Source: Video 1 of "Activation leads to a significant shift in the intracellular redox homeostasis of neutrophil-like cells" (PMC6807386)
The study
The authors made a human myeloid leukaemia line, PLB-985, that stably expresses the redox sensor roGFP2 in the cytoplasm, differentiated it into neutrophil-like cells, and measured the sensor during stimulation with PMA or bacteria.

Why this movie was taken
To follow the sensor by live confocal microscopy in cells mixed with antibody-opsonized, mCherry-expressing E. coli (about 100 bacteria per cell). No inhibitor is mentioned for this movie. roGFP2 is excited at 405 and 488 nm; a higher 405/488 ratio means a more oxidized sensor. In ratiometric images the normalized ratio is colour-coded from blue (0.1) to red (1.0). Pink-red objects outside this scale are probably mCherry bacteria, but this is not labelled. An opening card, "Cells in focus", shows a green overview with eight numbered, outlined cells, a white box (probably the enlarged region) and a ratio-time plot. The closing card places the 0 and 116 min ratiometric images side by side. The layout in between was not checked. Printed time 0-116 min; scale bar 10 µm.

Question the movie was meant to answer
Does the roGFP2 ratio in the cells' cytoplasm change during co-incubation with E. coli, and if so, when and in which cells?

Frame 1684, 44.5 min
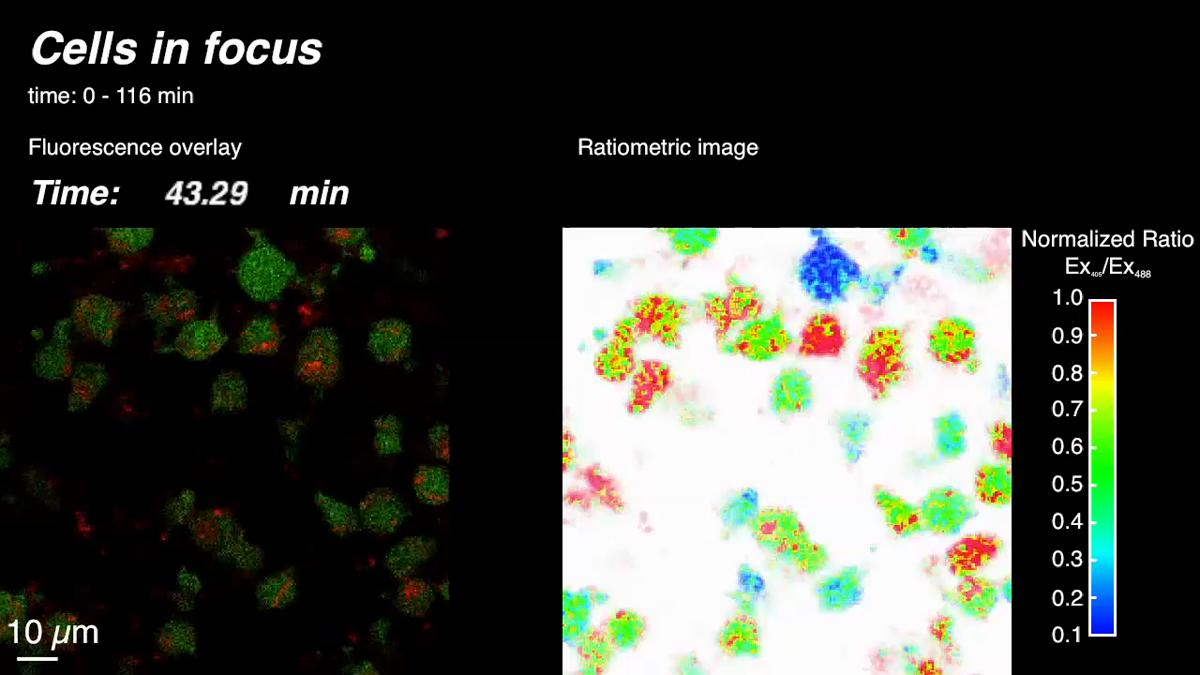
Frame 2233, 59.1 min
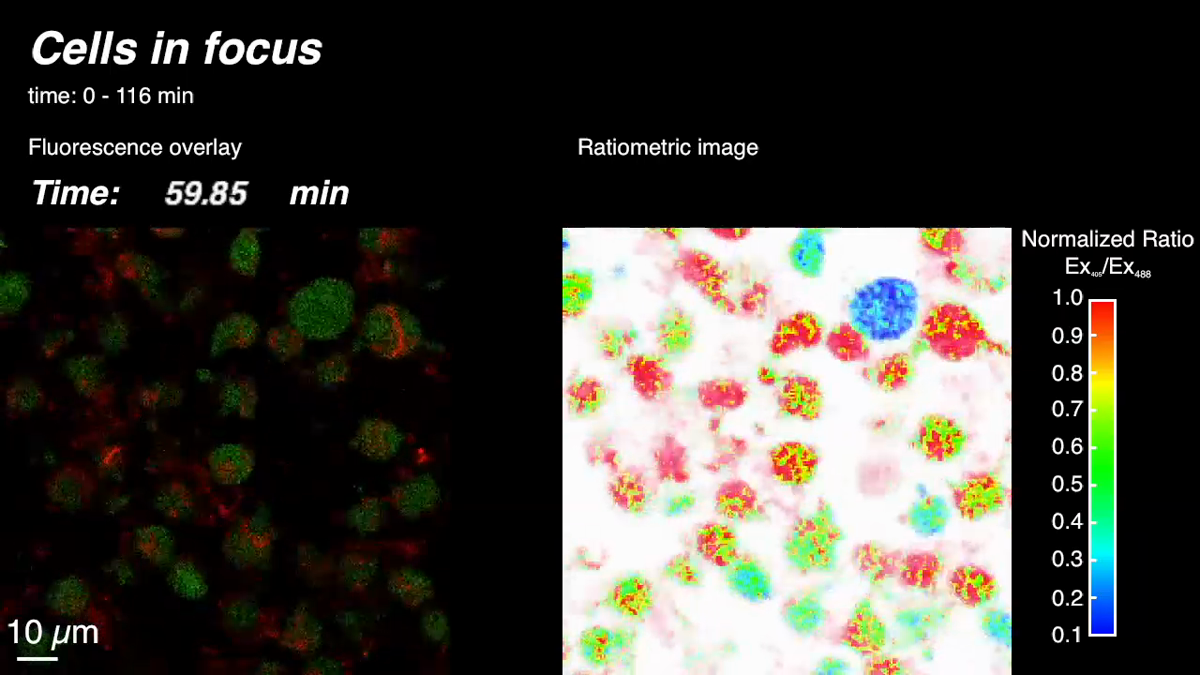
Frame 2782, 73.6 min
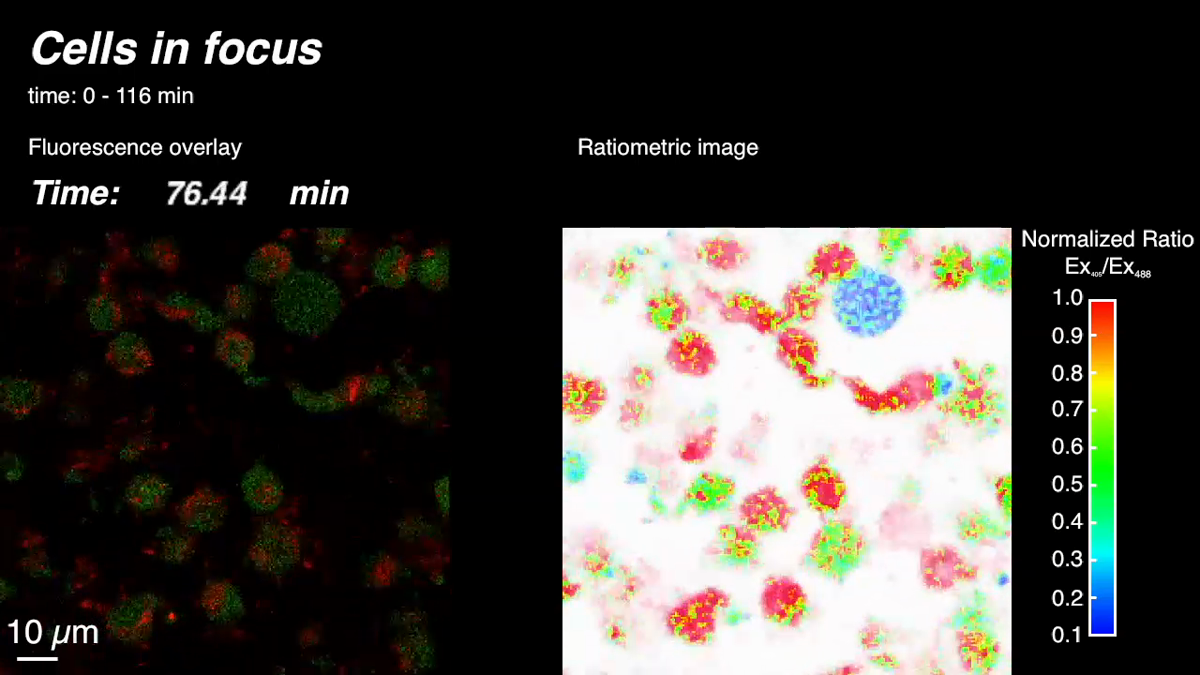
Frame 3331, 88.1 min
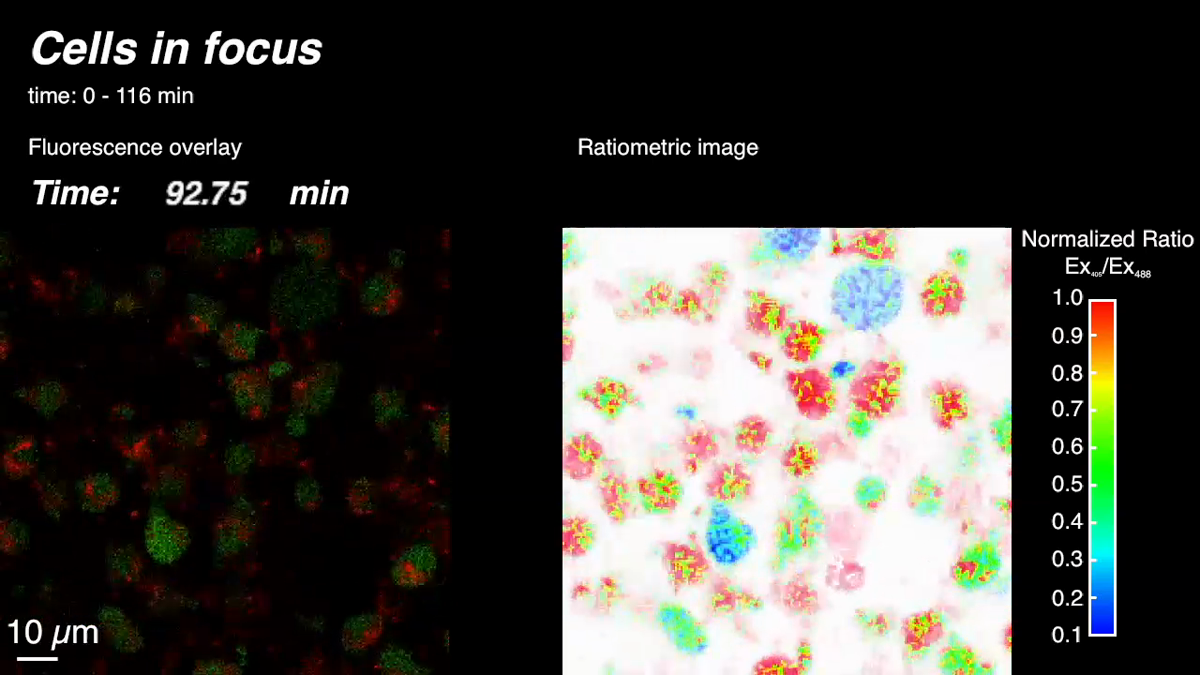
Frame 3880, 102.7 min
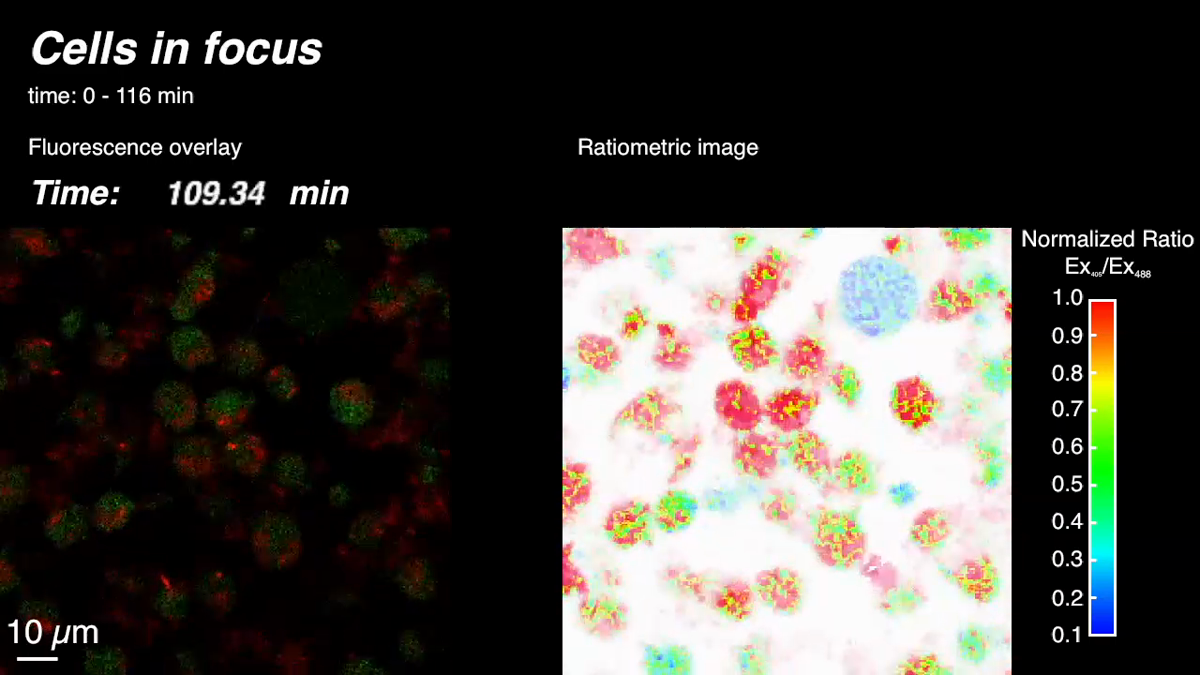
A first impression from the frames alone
The reduced large cell becomes a widening pale sphere, dims and disappears abruptly. Seen: it loses its protrusion and rounds up. Its profile widens from roughly 14 to 19 µm (43 to 109 min) while its sensor dims strongly, and it is gone within about half a minute near 110 min. It reads low throughout. Inference: osmotic-type swelling, with dilution or leakage of cytosol and final rupture, would be death without prior cytoplasmic oxidation. Dilution alone cannot account for the dimming. Bleaching during long residence in focus, settling to a wider optical section, or leaving the plane could explain part or all of it.

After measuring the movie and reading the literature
A reduced neutrophil-like cell widens, fades and vanishes
In one movie, one large neutrophil-like cell whose redox sensor stays near the reduced end widens, fades about seven-fold over an hour and then loses its last glow in place within under a minute; bursting is the likeliest reading, but no test of cell death was possible and a move out of the focal plane is not excluded.

What cannot be shown comes first: this movie has no z-stack, volume marker, death dye or matched bleaching control, so that the cell burst is inferred from one event in one cell.

While most cells in the field turn from reduced to oxidized with opsonized E. coli, one unusually large cell near the upper edge stays blue. The described sequence is real. Between 43 and 110 min its half-maximum width rises from 15.3 to 18.8 µm in the ratio panel and from 14.4 to 17.3 µm in the fluorescence overlay, and its interior green falls seven-fold. For a sphere that is about 1.8-fold in volume, leaving about a four-fold loss that dilution cannot explain. The widening is uneven: the green width is nearly flat from 77 to 105 min while fading continues. The mapped ratio creeps from 0.16 to 0.25. Then the signal goes 11.2, 8.0, 2.6, 0.3 in four consecutive 0.24-min frames, in place.

A rounded, widening cell that abruptly loses a soluble cytosolic protein is what rupture should look like. The field signal is steady during the loss, and no large sphere reappears; the small blue cell at the top edge was probably already emerging. Three measurements point the other way. The last image is centre-weighted, as for a sphere's cap leaving the optical section. The field signal fell about a fifth shortly before the loss, and some neighbours faded then. Cells in this preparation often drop out of focus. The hour-long fading is near-exponential, as bleaching would give; the one bluish neighbour faded at 0.018 per minute against about 0.03, and oxidized tracks ranged widely. I put rupture at 55% and departure from focus at 35%.

The authors do not discuss this cell. Their Figure 3B shows it paling up to a panel labelled 116 min, apparently contradicting the movie. Two panels matched by eye suggest that the figure's labels run ahead of the movie clock by about a third, so its last panel lies near 88 movie minutes (extrapolated). The disappearance was not plotted.

The nearest paper opened describes pyroptotic macrophages that gain 30-50% volume over some 13 min, then rupture. What would remain new is lysis of a neutrophil-like cell without strong sensor oxidation. The two other videos inspected end by 60 min and cannot test it. It is a modest lead: repeat with z-stacks and an impermeant DNA dye.

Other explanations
1. Departure from the focal plane (about 35% for the final event). For: centre-weighted last frame; drop of field signal and of some neighbours just before; cells here often leave focus within one or two frames. Against: over an hour held in focus, field steady during the loss itself, and a 19 µm sphere must move many µm in under a minute without sideways shift or residual haze (inference).
2. Bleaching during continuous residence (probably a large part of the slow fading; cannot explain the end). For: near-exponential decline of about 0.03/min; the only bluish long-tracked neighbour (1 of 18 tracks) fell 0.018/min over 47-56 min; reduced roGFP2 absorbs 488 nm more strongly (established). Against: the four longest-lived oxidized tracks gave -0.011, -0.010, +0.007 and -0.032/min; the last, with a shrinking area, equals the target's rate. These controls are unmatched and decide nothing.
3. Slow leak from partial permeabilization (about 25% as a contributor): not separable from bleaching here.
4. Settling, flattening or a changed optical section explains the width (about 30%): volume is not measured.
5. Moved to the upper edge (about 5%): the blue cell there is smaller and probably already emerging.
6. Splice or encoding artefact (about 2%): clock and neighbours advance normally.

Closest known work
Nearest opened: PMC6294780 (passages read). Pyroptotic mouse macrophages swell 30-50% from about 13 min before rupture, then release cytosolic proteins. Same: swelling then sudden rupture. Different: cell type, trigger, dyes proving permeability, far shorter swelling, no redox sensor. What is left as new: one neutrophil-like cell with a reduced sensor, in which rupture itself is unproven.
Source paper PMC6807386 (opened): shows the cell in Fig. 3B but does not discuss it.
Not opened (search results only): PMC6138659 (chromatin swelling in NETosis), PMC5423591 and PMC10418979 (live NETosis imaging, the former including E. coli), PMC5839695 (roGFP2 in phagocytosed bacteria), PMC7200749 (neutrophil resistance to pyroptosis).
Six searches (plus one refused for lack of calls) gave five result lists; none listed a report of lytic loss with a reduced roGFP2 sensor. This is weak evidence of absence.

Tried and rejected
Mask diameter was unstable (merging with neighbours and edge) and showed a smaller rise; replaced by sector-median half-maximum profiles, but its values are reported. Mean green of all other segmented cells (45 to 24) rejected as bleaching control: mixes oxidation, focus exchange and threshold selection. Automatic tracks gave 18 long tracks, 1 bluish, none of them the target; rough guide only. Sudden-loss detector failed the positive-control rule because its threshold excluded the target. Move to the top edge judged unlikely. Fig. 3B's apparent survival to 116 min attributed to label mismatch. Videos 5 and 8 were opened but not examined before calls ran out.

